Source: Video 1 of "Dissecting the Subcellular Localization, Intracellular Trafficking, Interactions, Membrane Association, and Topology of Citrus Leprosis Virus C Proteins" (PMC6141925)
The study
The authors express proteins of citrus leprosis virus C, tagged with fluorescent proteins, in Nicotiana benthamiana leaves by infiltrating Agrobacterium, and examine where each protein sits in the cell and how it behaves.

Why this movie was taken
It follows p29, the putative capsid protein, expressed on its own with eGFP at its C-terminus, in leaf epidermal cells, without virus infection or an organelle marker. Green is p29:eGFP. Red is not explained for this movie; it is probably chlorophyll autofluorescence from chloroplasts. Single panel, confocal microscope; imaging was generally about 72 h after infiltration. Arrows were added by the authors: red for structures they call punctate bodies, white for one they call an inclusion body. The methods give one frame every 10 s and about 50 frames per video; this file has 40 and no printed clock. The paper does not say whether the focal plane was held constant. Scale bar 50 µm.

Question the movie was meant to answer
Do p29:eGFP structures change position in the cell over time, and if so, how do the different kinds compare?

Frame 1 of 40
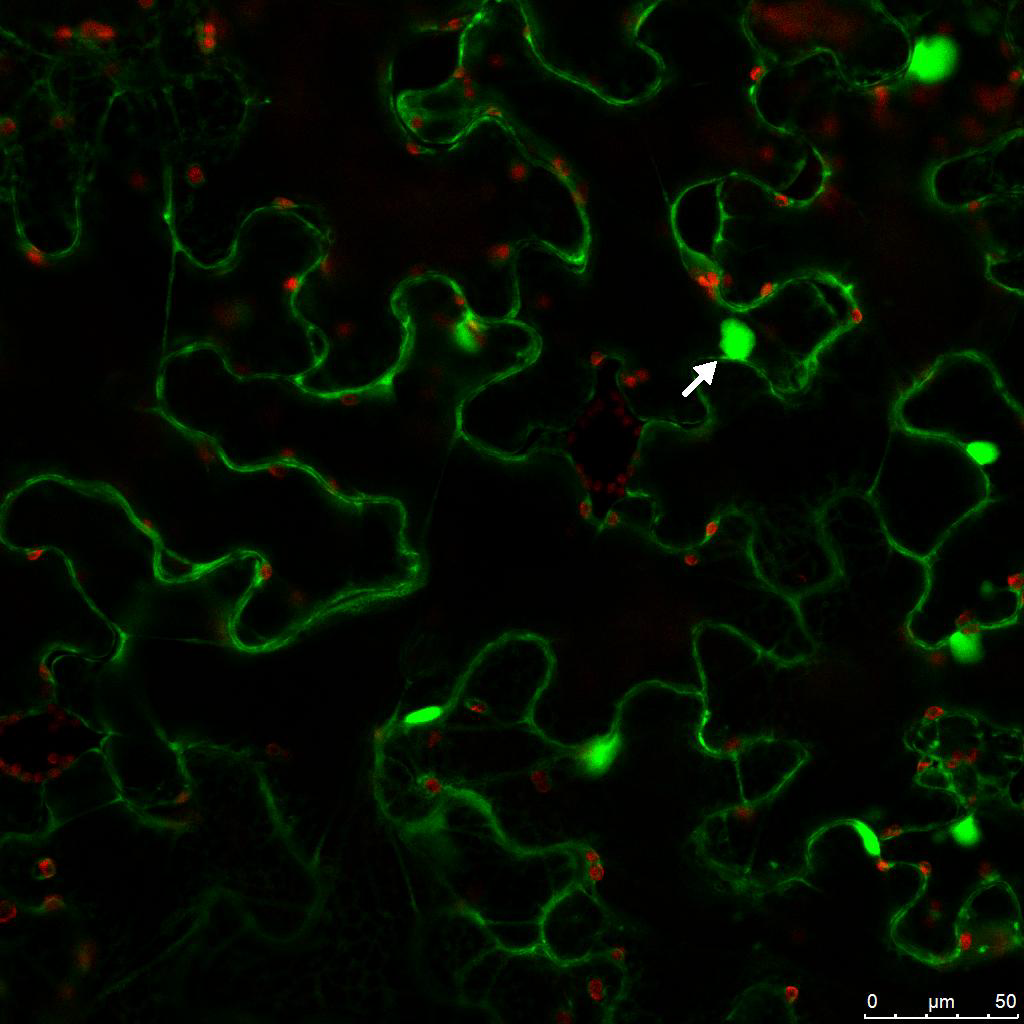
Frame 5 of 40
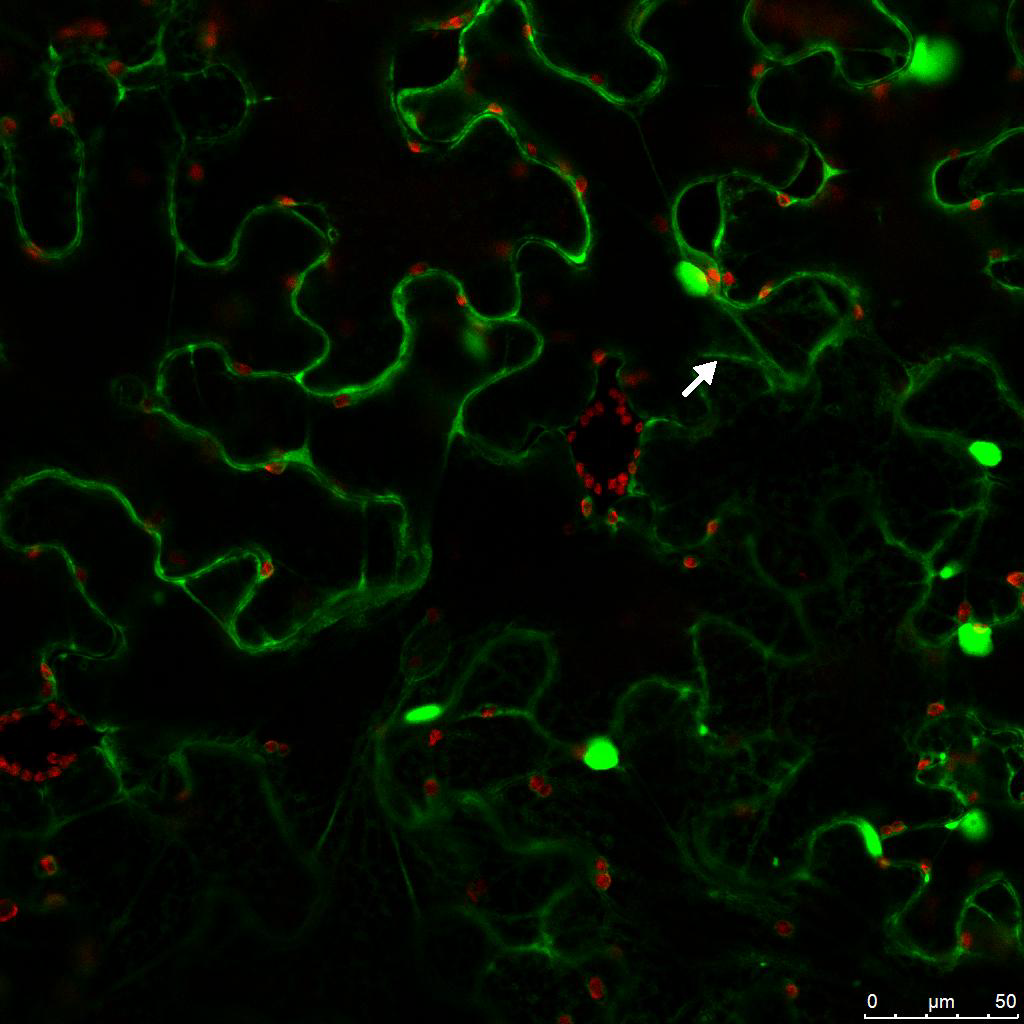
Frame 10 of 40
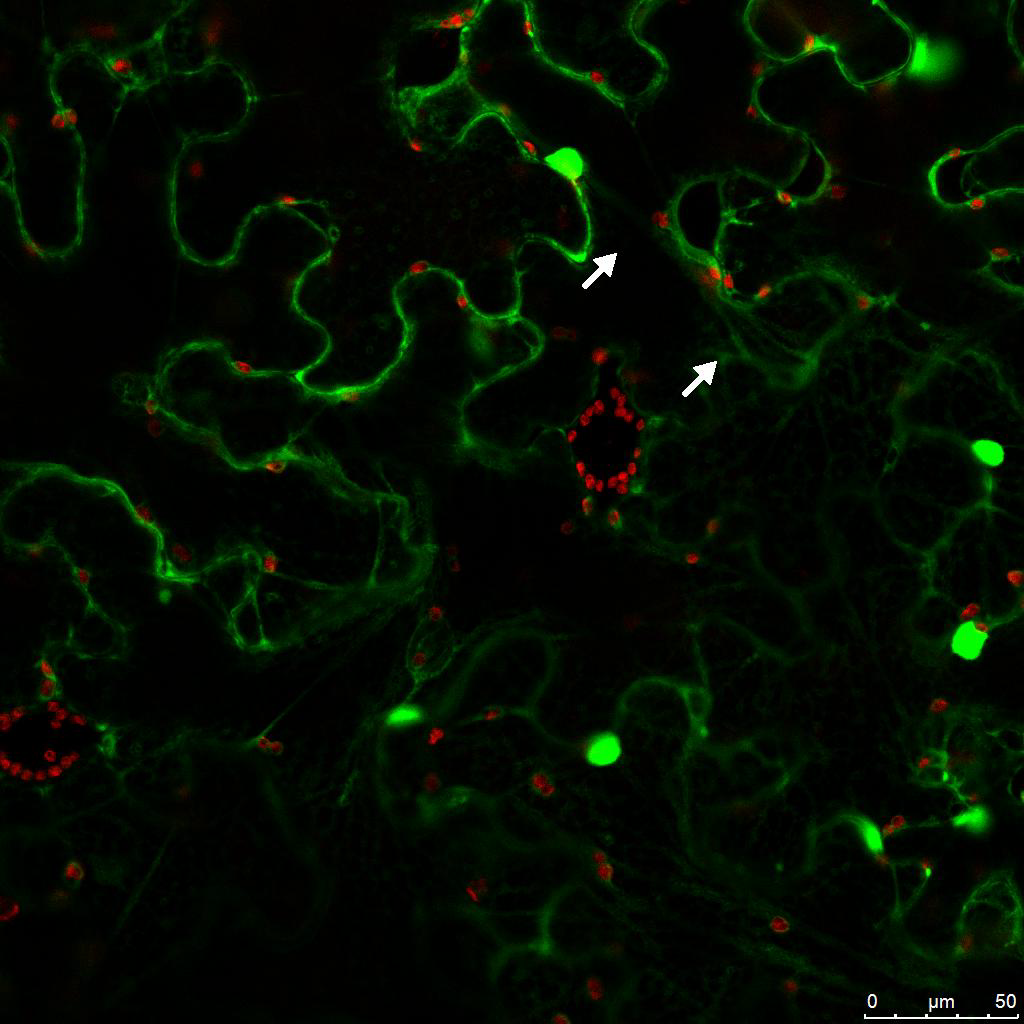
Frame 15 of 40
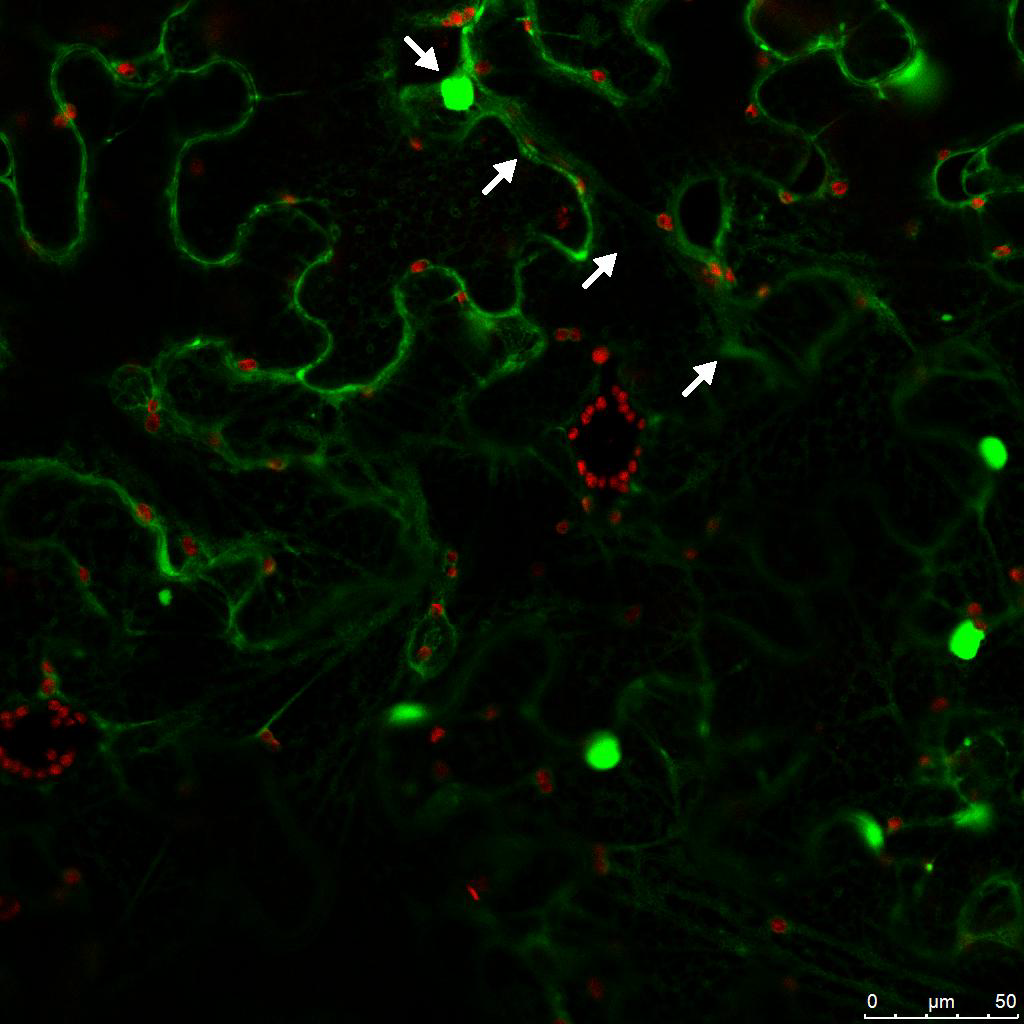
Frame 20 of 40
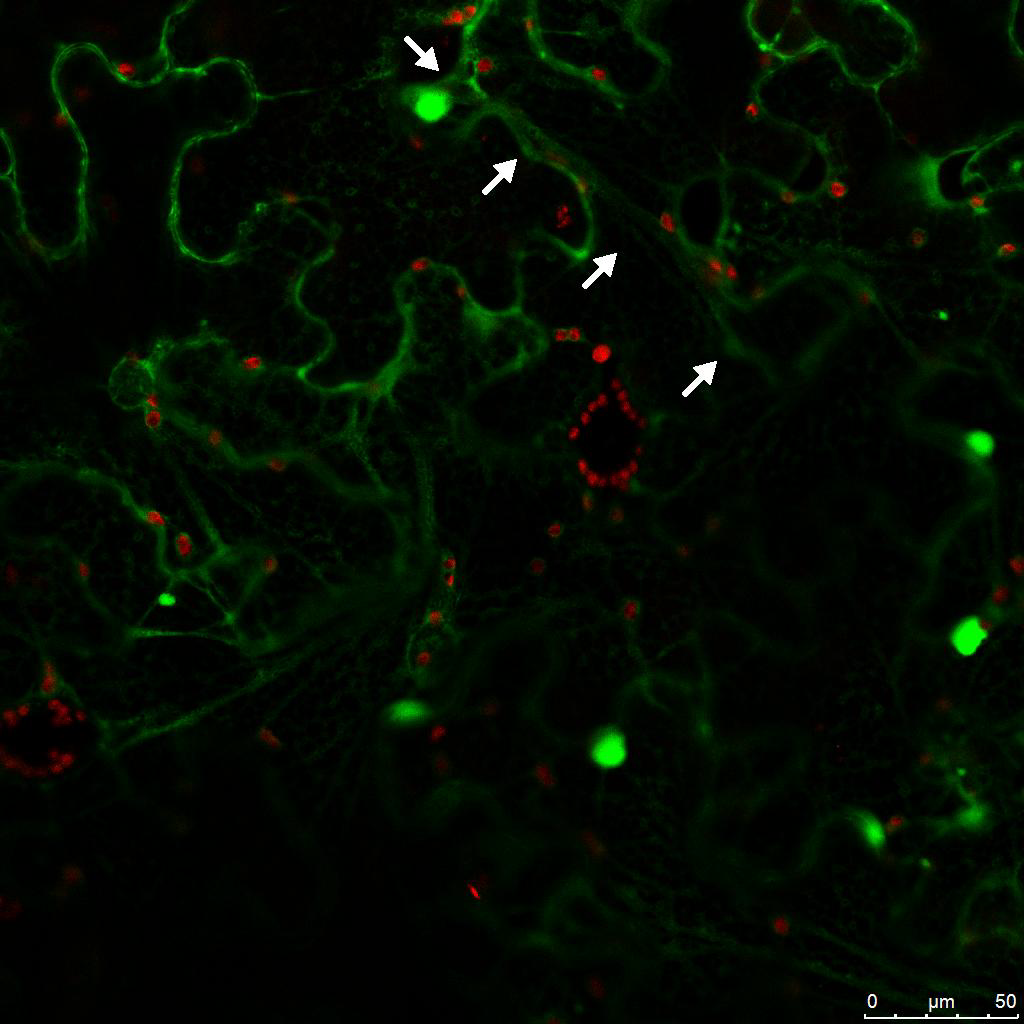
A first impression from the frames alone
A 10–15 µm p29 body is carried across the cell alone, past chloroplasts that hardly move. Seen: the body, larger than any single chloroplast, squeezes past a chloroplast cluster. It then crosses the open cell interior and follows the far margin, while the cluster, other chloroplasts and cell outlines stay almost in place. Only a faint strand or none is visible under it mid-crossing. Established: bulk streaming tends to carry many organelles together, while myosin-bound cargo or a nucleus can move individually. Inference: the body may be coupled selectively to actin–myosin, or to a moving membrane or nucleus, rather than swept by flow. Alternative: the chloroplasts are anchored and only the body is free to drift.

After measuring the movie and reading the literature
Big viral-protein lump crosses cell past still chloroplasts
In one cell of one movie, a lump of viral coat-like protein about 11 micrometres wide travelled about 120 micrometres along what looks like a cytoplasmic strand, at the ordinary speed of flowing plant cytoplasm, while nearby chloroplasts shifted only a few micrometres; what moved it was not tested.

What moved the body was not tested. No flow tracer, actin or myosin block, or nuclear marker accompanies this movie, and the event is single: 1 of 8 large bodies followed in frames 1-14, in one cell, and 0 of 3 other movies repeats it in a testable way.

The event itself is real. The arrowed p29:eGFP body, about 11 um across, moves 122 um along its path in 13 intervals, almost straight. At 10 s per frame it averages about 0.94 um/s and peaks near 1.7 um/s. Field drift is under 2 um. Adjacent chloroplasts step a median of 1.0 um against 10.5 um for the body, and none follows it. They are not perfectly still: one shifted about 5 um in the body's direction as it passed and partly came back, which may be a nudge or bleed-through, and others in the region moved up to 6.3 um net. Seven other large bodies moved 0.7-5.9 um in the same frames, but one of the field's bodies shifted about 13 um later.

One part of the description needs correcting. A faint green band lies beside the route before the body arrives and is clearer afterwards. A strand slightly out of the initial focal plane is the likeliest reading, but brightening coincides with a focus change, so cytoplasm left by the passage is also possible.

The interpretation is weaker. Nearly stationary chloroplasts do not argue against streaming, because they can be anchored at the cortex beside moving cytoplasm (established knowledge). In this host an inert inclusion tracer that does not bind myosin moves at about 1 um/s, like small organelles. The p29 body's speed fits that, so selective motor coupling is not required; but the tracer was only 0.4-2.1 um, and actin and ER association of p29 puncta keeps selective coupling possible. A labelled nucleus is unlikely, though the check in this movie is weak, and an unlabelled nucleus travelling along is not excluded.

The source paper plots this very body in Figure 6a as unidirectional movement and suggests an actin-dependent flux. Motile viral inclusions on actin are known, although large CaMV P6 bodies are reported as relatively non-motile. What is added here is a speed, a chloroplast comparison and a visible band, for one body. A decisive test is Golgi or mitochondrial tracking on the same strand at 1 s, with nuclear and actin markers.

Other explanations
1. Selective coupling to actin-myosin or moving ER (first reader's preference). For: p29 puncta co-localise with actin, PCC 0.63, and with ER, PCC 0.66 (text); no other object co-moves. Against: those data are for puncta, not this large body; its speed is that of an inert tracer. Not excluded; about 15-20%.
2. Labelled or co-carried nucleus. For: about 11 um is a plausible nuclear size; plant nuclei can be moved by myosin XI-I (stated). Against: authors' Z-stacks place only p15 inside nuclei; p29 inclusions lack the nucleolar void seen in GFP and p15 nuclei; none is seen here in unsaturated frames 33-37, though those frames are out of focus, so this test is weak. An unlabelled nucleus moving with the body is not excluded. About 10%.
3. Focus or stage artefact, or two bodies linked as one. Against: followed in every frame, drift 1.8 um, same body plotted in Fig 6a. About 1%.
4. Free drift in the vacuole. Against: directed, nearly straight run beside a band and along the margin. About 1%.

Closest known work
PMC6141925 (opened; source): nearest; same body and path plotted. What is left as new is only a measured speed, the chloroplast comparison and the visible band, each for one body.
PMC4591342 (passages opened): nearest outside paper; inert uNS inclusions in N. benthamiana are carried at about 1 um/s like organelles. Same host and speed; bodies 0.4-2.1 um, no chloroplast comparison in passages read.
PMC5670102 (review, passages opened): CaMV P6 inclusions move on actin and latrunculin B inhibits this; large ones relatively non-motile. Differs: a large body moves here. The primary paper PMC2633818 was not available.
PMC13680970 (passages opened): direct against indirect or hydrodynamic organelle movement; no viral inclusion experiment in passages read.
PMC7859179 (passages opened): p29-eGFP forms puncta and large inclusions; no motility in passages read.
PMC12086157 (search abstract only): Chara, stationary cortical chloroplasts beside moving endoplasm.

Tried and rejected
Stage drift as cause (1.8 um by frame 14). Chloroplast steps of 7-11 um: two of three recovered in place at lower threshold, third only by a likely candidate. Nucleolar void in unsaturated frames: none, but out of focus, so weak. Co-moving red objects along the path: none, while the body shows clearly in the green kymograph. Small co-moving green cargo cannot be judged at 10 s per frame. Frames after 20 were not used for speed because focus and signal change. Frames 36 and 40 give identical body measurements, suggesting a repeated frame; outside the event and not checked further.

